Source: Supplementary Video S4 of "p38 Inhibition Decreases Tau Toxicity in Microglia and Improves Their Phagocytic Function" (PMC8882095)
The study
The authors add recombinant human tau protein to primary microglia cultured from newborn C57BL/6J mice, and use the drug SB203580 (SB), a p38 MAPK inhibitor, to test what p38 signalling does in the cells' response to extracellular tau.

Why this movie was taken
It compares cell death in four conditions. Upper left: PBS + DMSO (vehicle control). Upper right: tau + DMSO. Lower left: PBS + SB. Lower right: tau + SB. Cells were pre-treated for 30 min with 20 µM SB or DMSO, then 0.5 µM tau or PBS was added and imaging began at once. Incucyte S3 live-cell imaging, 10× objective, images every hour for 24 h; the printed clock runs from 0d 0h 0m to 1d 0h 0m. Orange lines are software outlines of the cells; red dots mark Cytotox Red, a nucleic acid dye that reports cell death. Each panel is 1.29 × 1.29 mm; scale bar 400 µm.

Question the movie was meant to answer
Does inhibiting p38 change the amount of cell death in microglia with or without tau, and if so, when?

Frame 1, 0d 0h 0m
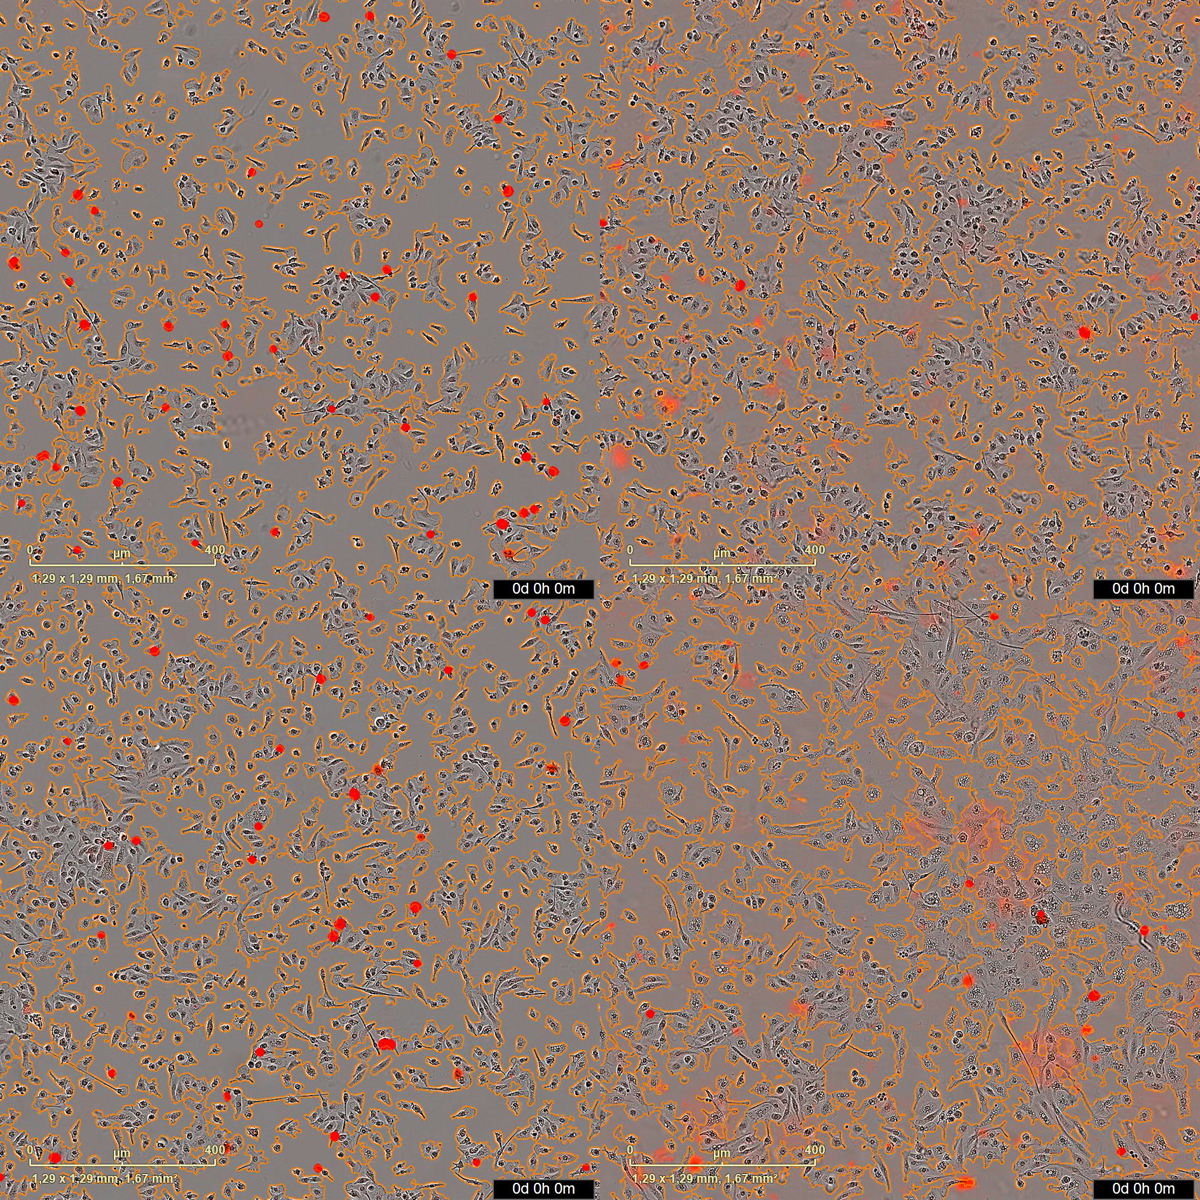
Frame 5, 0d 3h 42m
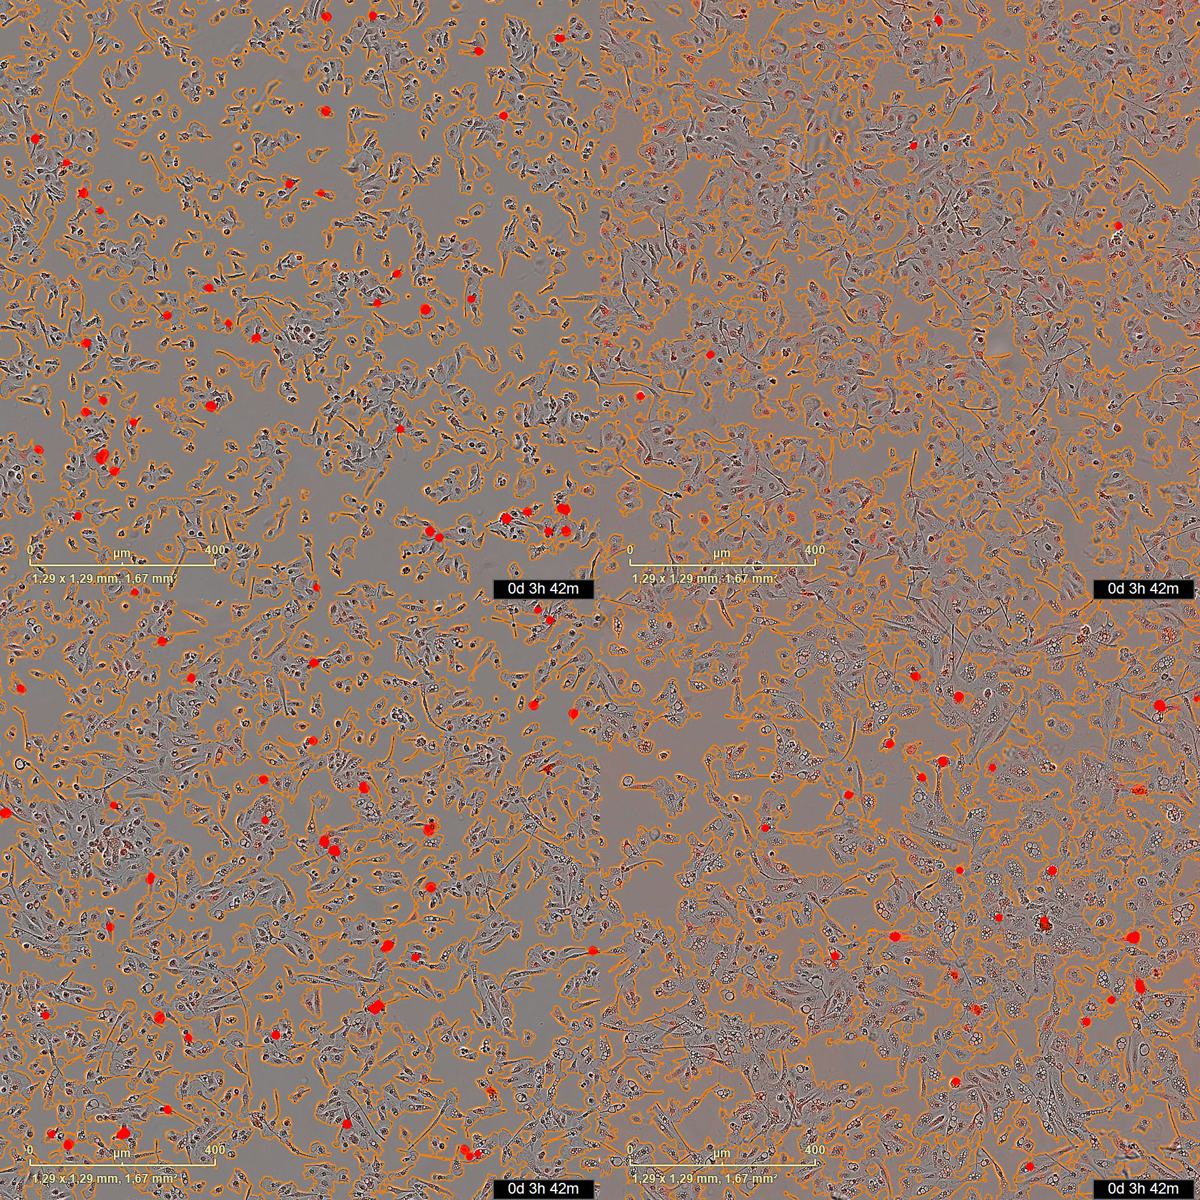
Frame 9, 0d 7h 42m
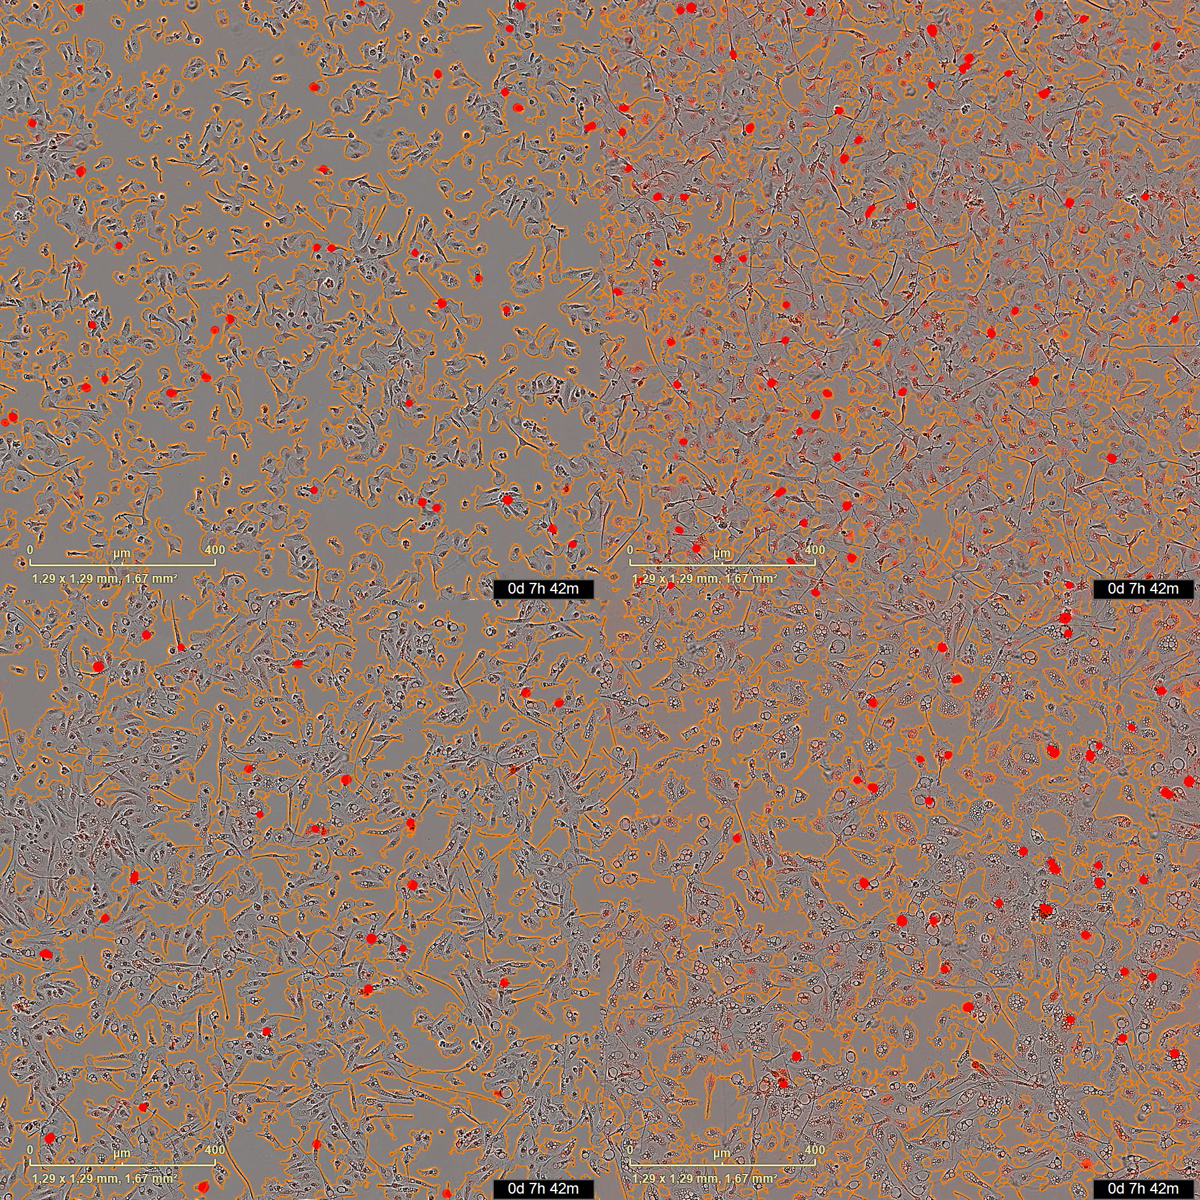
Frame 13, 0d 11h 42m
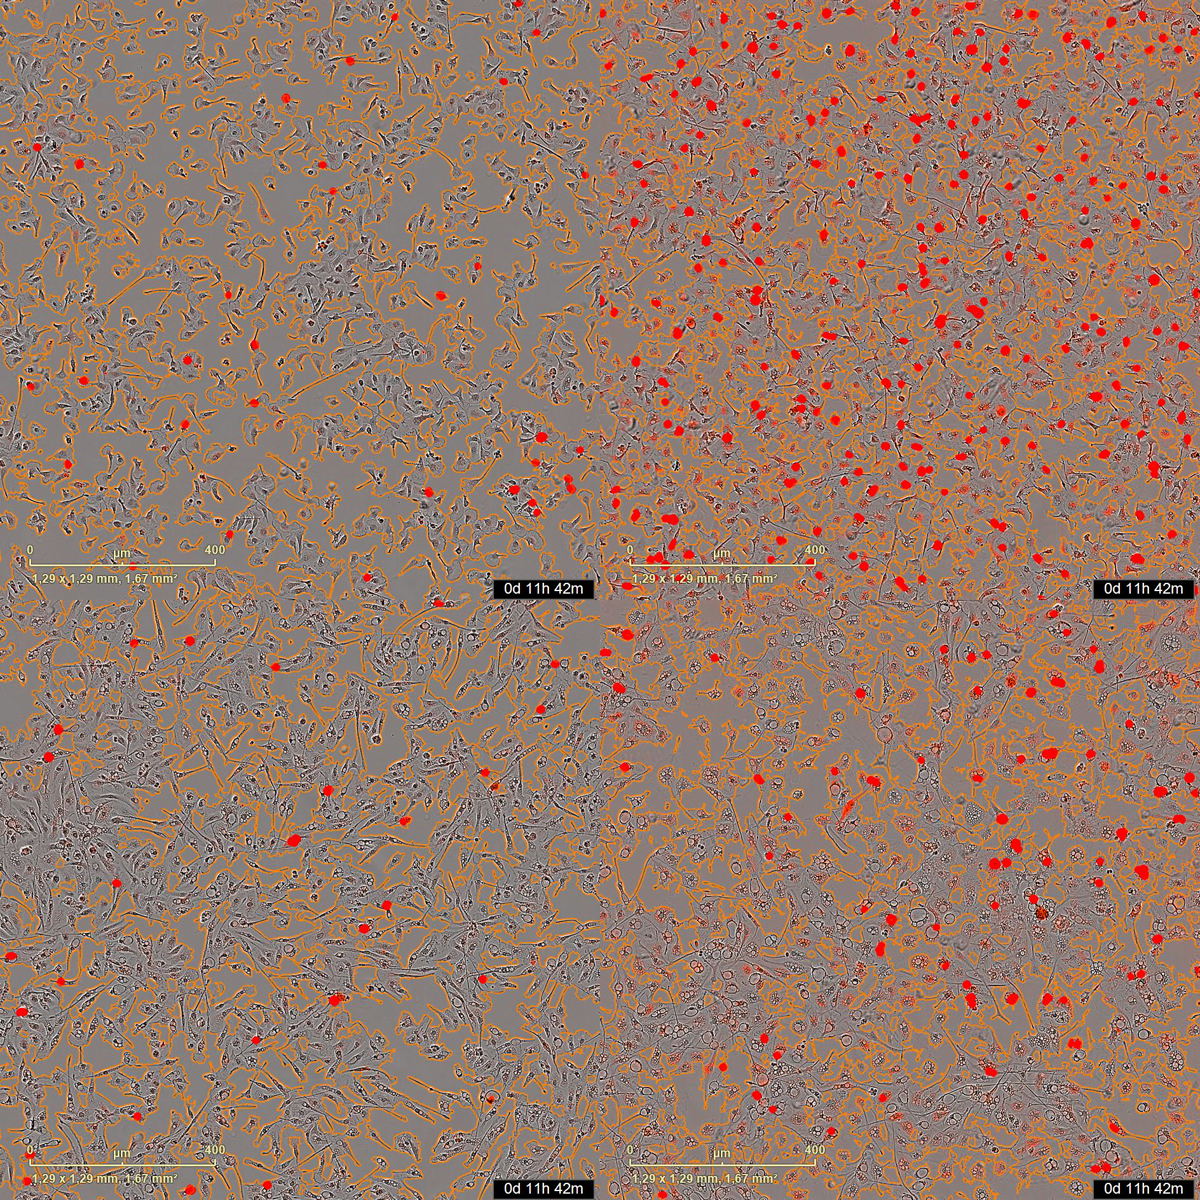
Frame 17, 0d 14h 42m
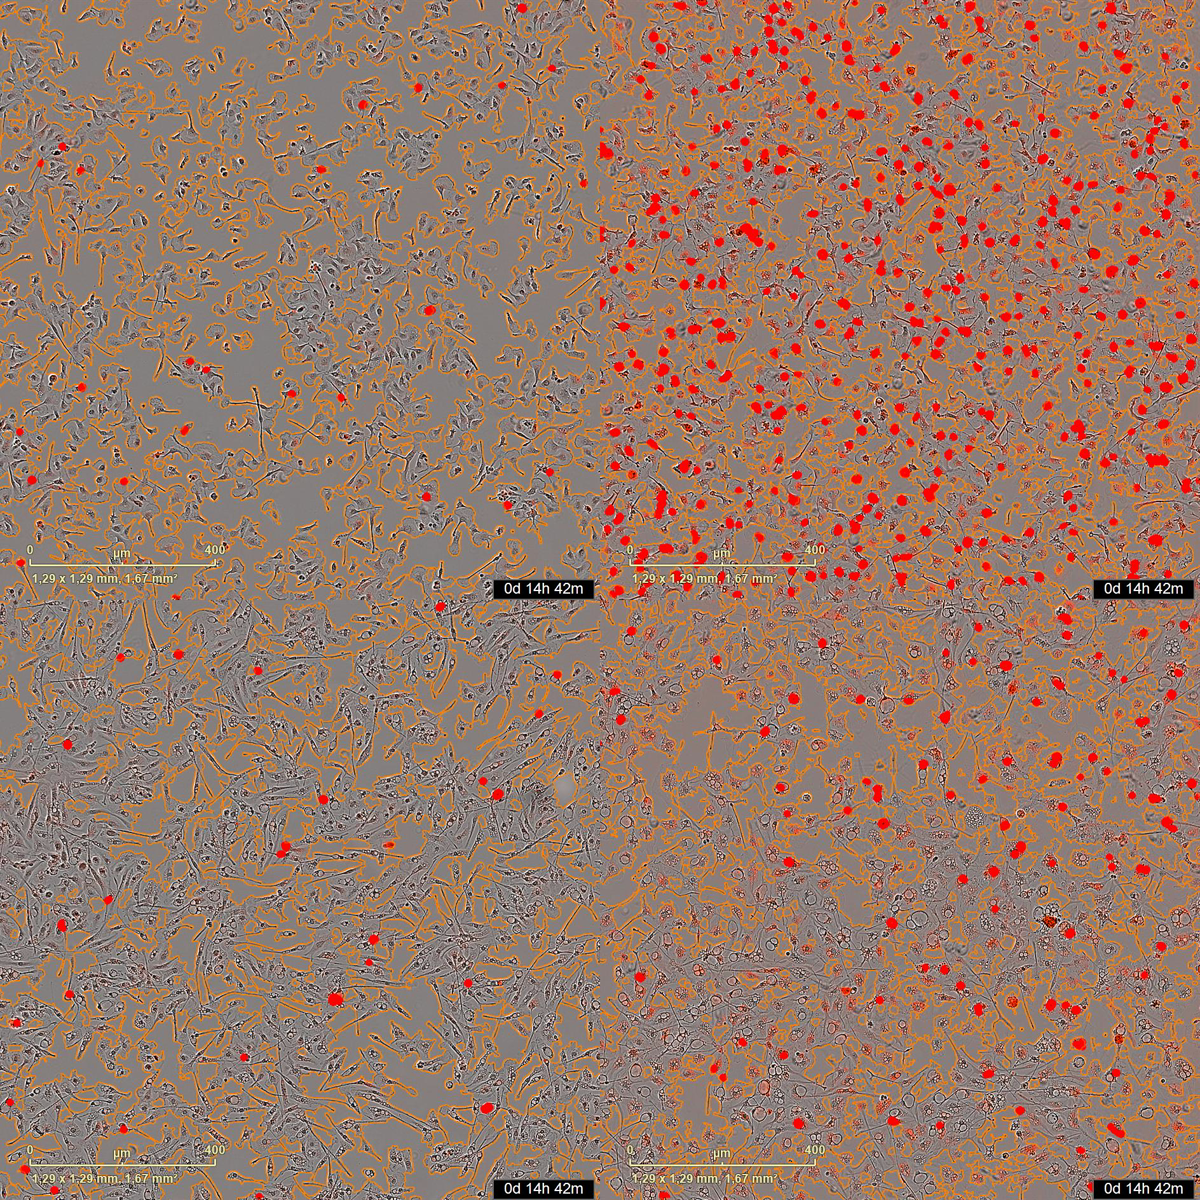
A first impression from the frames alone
Tau accelerates and enlarges SB-induced vacuoles, and the cells tolerate them for most of a day. Seen: clear vacuoles appear in both SB wells but are largely absent from the DMSO wells in the first hours. They appear sooner and grow larger with tau, and many vacuolated cells exclude dye to 24 h. Established: SB203580 can vacuolate some cell types through targets including PIKfyve, as cited in the notes. Inference: tau uptake could supply membrane and fluid to a compartment that can no longer mature or shrink, so vacuole growth may act as an unintended readout of tau uptake. Trapping tau in such compartments could itself protect, confounding the p38 interpretation.

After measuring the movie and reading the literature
Drug-induced vacuoles grow sooner in tau-treated well
Mouse microglia given a common p38-blocking drug fill with clear vacuoles, and in the one well that also got tau these were more numerous from the first image and enlarged sooner, a lead that had gone by the end of the day and that one well cannot pin on tau.

The tests that would decide this could not be run: there are no replicate tau+SB wells, no images before tau, no dose series and no label for tau or membrane. Everything below is one field per condition.

Microglia given SB203580 fill with clear, round vacuoles in both SB fields. Vehicle cells stay almost clean and tau-only cells show few early on. A ring detector checked by overlay agrees: at 3 h 42 min it finds 1828 hits in tau+SB, 797 in PBS+SB, 533 in tau alone and 338, the false-positive floor, in vehicle.

The best evidence for tau is size. Larger vacuoles start level, 4 against 4, and reach 39 against 13 by frame 5 and 91 against 28 by frame 13. In five shuffled crop pairs sharing position and frame, tau+SB scored higher in five.

Several measurements go the other way. Tau+SB already leads in number in the first image, 1044 against 452. Number then grows by the same factor in both whole fields, 1.75 and 1.76; only the left third, picked afterwards, grows faster with tau (2.6 against 1.8), and the other two thirds grow slightly slower. The tau+SB field has a threefold gradient at the start, and its vacuole-rich half is denser. The lead reverses by frame 21, perhaps partly because dye and death hide vacuoles. A well or position difference could therefore explain much of the gap.

Tolerance is seen only in a limited sense. Many vacuolated cells lack a solid death mark at 24 h, and tau+SB ends with 98 red objects against 406 for tau alone, but vacuolated cells were not tracked one by one.

The cause of SB vacuoles is largely known. SB203580 inhibits PIKfyve and swells endolysosomes with little death over a day (PMC10803372), while two other p38 inhibitors do not vacuolate HT29 cells (PMC3154272). PIKfyve inhibition can hold tau fibrils away from lysosomes in neurons (PMC8134070). The source's Fig. 5 images show the SB vacuoles, but its text mentions vacuoles only for tau alone, and reads the higher Lysotracker signal as more lysosomes. That reading deserves a check for swelling.

Whether tau fills the vacuoles, or trapping protects, is untested. None of the three other movies contains SB; in the one measured, tau alone gave no early rise. I judge SB as the cause near certain, a true tau effect about even, tau as cargo about 20%, protection by trapping about 10%. The value is mainly a warning about the inhibitor, with a testable interaction.

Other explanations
1. Well or position difference (uneven SB, longer handling, local density). For: lead at clock 0, threefold gradient, denser right half, equal fold growth in number, one field. Against: large vacuoles start equal and diverge; 5 of 5 position-matched blind pairs favour tau. About 45%.
2. General activation: tau activates cells without its cargo entering the vacuoles. For: tau and LPS both make vacuoles in the source, and tau activates p38 without internalization. Against: tau+DMSO barely rises in the first 4 h (535 to 533 hits). About 30%, as one form of a true tau effect.
3. Dying-cell vacuoles. Against: they precede the rise in death and grow in PBS+SB, where red objects fall 35 to 24. Under 5% for the early phase.
4. On-target p38 inhibition, not vacuoles, protects (the authors' view). The movie cannot separate these. PBS+SB has vacuoles without added death, so vacuoles need not be toxic; this does not show they protect.
5. Imaging artefact (outlines, halos, focus). Against: vehicle and tau-only panels bound false positives and the vacuoles are plain by eye. Under 3% for the vacuoles themselves; the late fall in tau+SB may partly be one.

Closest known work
Nearest: PMC10803372 (opened by passages). SB203580 inhibits PIKfyve and, with p38 inhibition, swells late endosomes/lysosomes; rapid, reversible, little death in 24 h. Same drug and appearance; differs in cell lines, dose (50 µM in the passage read) and no tau in those passages. Left as new: the microglia case, and a possible tau-by-SB interaction seen in one field.
PMC3154272 (opened by passages): SB202190/SB203580 vacuoles in many cell types including primary cells, not with BIRB-796 or VX-745 in HT29. No microglia or tau in the passages read.
PMC8134070 (opened by passages): PIKfyve inhibition enlarges endosomal compartments and holds tau fibrils away from lysosomes. Nearest to trapping; neurons and HEK cells, fibrillar tau, uptake unchanged in neurons.
PMC8882095 (source, opened): tau vacuoles and greater tau uptake with SB; no link to SB vacuoles found.
PMC4329815 (search listing only): macropinocytic vacuolization.
PMC5558740 (search listing only): microglial tau uptake.

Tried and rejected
Template matching on the blue channel found almost nothing where vacuoles were plain. Looser ring detectors marked halos and outlines, and filling outlines in blue destroyed the image; vacuole counts from all of these were discarded. Rejected claims: tau starts the lead (present at clock 0); vacuole number grows faster across the whole field (x1.75 vs x1.76); tau keeps vacuoles larger all day (reversed by frame 21).

